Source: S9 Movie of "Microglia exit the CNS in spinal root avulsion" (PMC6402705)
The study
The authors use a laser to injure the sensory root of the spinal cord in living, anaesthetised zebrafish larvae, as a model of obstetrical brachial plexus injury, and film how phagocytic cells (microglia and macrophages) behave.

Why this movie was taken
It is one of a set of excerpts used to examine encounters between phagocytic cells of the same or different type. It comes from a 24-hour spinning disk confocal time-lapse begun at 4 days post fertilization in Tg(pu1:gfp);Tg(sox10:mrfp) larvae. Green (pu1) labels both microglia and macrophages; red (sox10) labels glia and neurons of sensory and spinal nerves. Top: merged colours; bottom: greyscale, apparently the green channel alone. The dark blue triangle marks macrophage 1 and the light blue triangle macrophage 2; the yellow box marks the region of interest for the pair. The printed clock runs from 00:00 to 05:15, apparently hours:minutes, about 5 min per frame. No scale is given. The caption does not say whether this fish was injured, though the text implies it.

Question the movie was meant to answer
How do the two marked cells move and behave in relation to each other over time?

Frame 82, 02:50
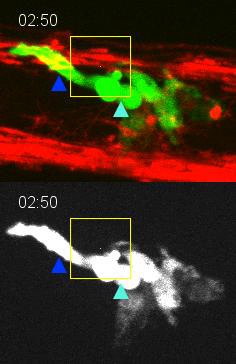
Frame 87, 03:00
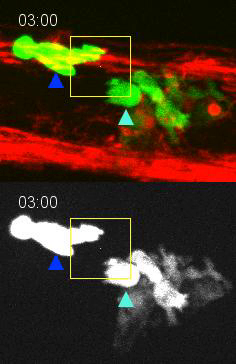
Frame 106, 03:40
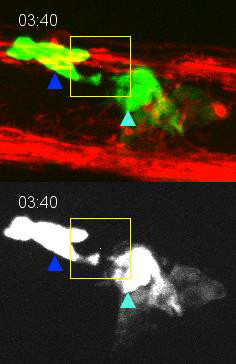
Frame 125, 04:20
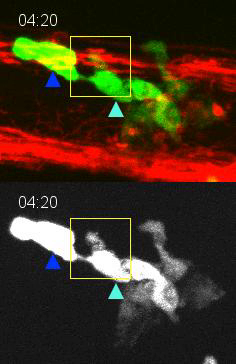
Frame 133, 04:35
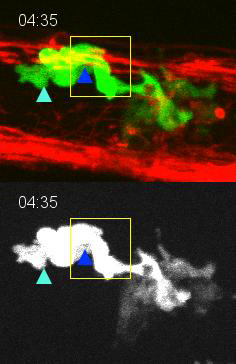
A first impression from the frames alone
The two macrophages seem to take turns reaching across the gap, as if signalling alternately. Seen: after full separation at 03:00, macrophage 2 extends a thick process towards macrophage 1 (03:05), draws it in and rounds up by 03:35-03:40. Macrophage 1 then sends out a knob on a thin neck (03:40). Macrophage 2 reaches again at 03:55 and is rounded as macrophage 1's knob returns on nearly the same route (04:00). By 04:20 macrophage 1's lobes are in and macrophage 2 stretches forward. A shared static cue would not by itself predict that one cell reaches while the other withdraws. Known: germinating Neurospora cells alternate sending and receiving states while homing on each other. Inference: macrophages might use a similar alternating exchange, or inhibit each other's fronts at a distance. With so few cycles at 5 min sampling, chance is a serious alternative.

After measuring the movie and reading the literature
Do two macrophages take turns reaching out?
Two neighbouring immune cells in an injured zebrafish push arms into the gap between them and pull them back, but in 17 images exactly one cell was reaching in 12 and both or neither in 5, which is what unlinked cells sharing one narrow space could also give.

Two macrophages sit beside a damaged sensory root in one zebrafish larva. The first reader saw them reach across the gap in turn and suggested signalling like that of fusing Neurospora cells. The tests that would show a cause (removing one partner, faster imaging, more pairs) cannot be run on these files.

What is seen. Images are 5 min apart with no drift or repeats in the window. From 03:00 to 04:20 both cells push lobes into the gap and pull them back. The named reaches are real: macrophage 2 at 03:05, macrophage 1 at 03:40, macrophage 2 at 03:50-03:55, macrophage 1 at 04:00-04:05, macrophage 2 at 04:15-04:20. But exactly one cell is out in 12 of 17 images. Both are out and touching at 03:45, and neither at 03:00, 03:20, 03:25 and 03:35. Macrophage 2 goes out and in twice before macrophage 1's lower lobe moves at all.

Is it more than chance? Extensions are negatively correlated (r = -0.41 to -0.60), and a plain shuffle calls this significant. But cells sharing a gap cannot overlap. When shuffles may not let tips cross, the null is about as negative (p 0.07-1.0), and independent simulated cells that stop at each other pass the plain test in 40% of runs. The constrained test has low power (8%). Counting states would find strict turn-taking in 94% of runs but loose turn-taking in only 26%; here it gives p = 0.11, or 0.25-0.42 if doubtful touching images are read the other way.

Against my reading: the last nine images alone are strongly anticorrelated (to -0.92; Fisher p = 0.04). That window was chosen after looking. It keeps a brief coupled phase possible, at about 5%.

Other movies. No second macrophage pair was measured. A pair in S2 shows no alternation by eye; microglia in S7 reach together, touch and withdraw.

Explanation. I infer independent protrusion with physical exclusion, perhaps with withdrawal after touch. None of these causes was tested. Competition between one cell's lobes was not seen (r = -0.03).

The paper scores macrophage contacts for direction and distance only; S8, S20 and S21 add nothing on timing. The nearest behaviour I read is fly hemocytes retracting together after contact. The observation is partly right, the signalling reading is not supported, and nothing new is established.

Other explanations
1. Alternating exchange or inhibition at a distance: about 7%. For: 03:40-04:20 (late r to -0.92, post hoc p 0.04). Against: 5 of 17 images both or neither out, M2-only cycles early (M1 out 0 of 8), no consistent lag. A loose alternation (3 in 10 states wrong) would be found only 26% of the time, so it is not excluded.
2. Contact-triggered retraction as main driver: about 11%. For: touch at 03:45, M1 knob gone at 03:50. Against: M2 stays out at 03:50-03:55, and retracts by 03:20 and 03:35 without visible contact; the paper scores macrophages as not redirecting after contact.
3. Competition between lobes of one cell: about 4%. For: M1 has two lobes, and competing arms are known in branched macrophages. Against: M1 lower against upper lobe r = -0.03; M2 far end against forward tip r = 0.39, p = 0.64.
4. Projection, focus or display: about 3%. For: saturated display, unknown depth, M1's thin-necked knob at 03:40 is lost at threshold 150. Against: the other main reaches persist over thresholds and there is no drift.

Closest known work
PMC4398973 (opened, nearest for the behaviour): Drosophila hemocytes, macrophage-like, retract lamellae simultaneously after contact; here the reaches are mostly not simultaneous and only some follow touch. PMC4238974 (opened): Neurospora tips recruit MAK-2 and SOFT about every 8 min, out of phase; the analogy proposed, but molecular, regular and between fusing cells. PMC12757058 (opened): macrophage arms compete on networks, seesaw within one cell; not between cells. PMC6402705 (opened, source): this movie, direction and distance only. PMC13075794 (not opened, title and abstract opening): cell-autonomous Neurospora oscillations. Searches found no alternating reach between macrophages. Left as new: nothing established; only an untested two-cycle sequence in one pair.

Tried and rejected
Plain shuffle and circular-shift correlations looked significant but the plain shuffle also flags 40% of independent, non-crossing simulations. Automatic splitting forces touching tips together and counted 4 both-out images of 18 (p = 1.0), so states were corrected by eye (p = 0.11) and correlations repeated without touching frames. In that repeat one setting reached r = -0.68, p = 0.07. My first claim that the state test was stronger rested on one example; simulation then gave 94% for strict and 26% for loose alternation. Drift and duplicate frames rejected. M1-rear and M2-far-end controls showed no clear coupling. Earlier parts of this movie were unusable because the cells mostly overlap.

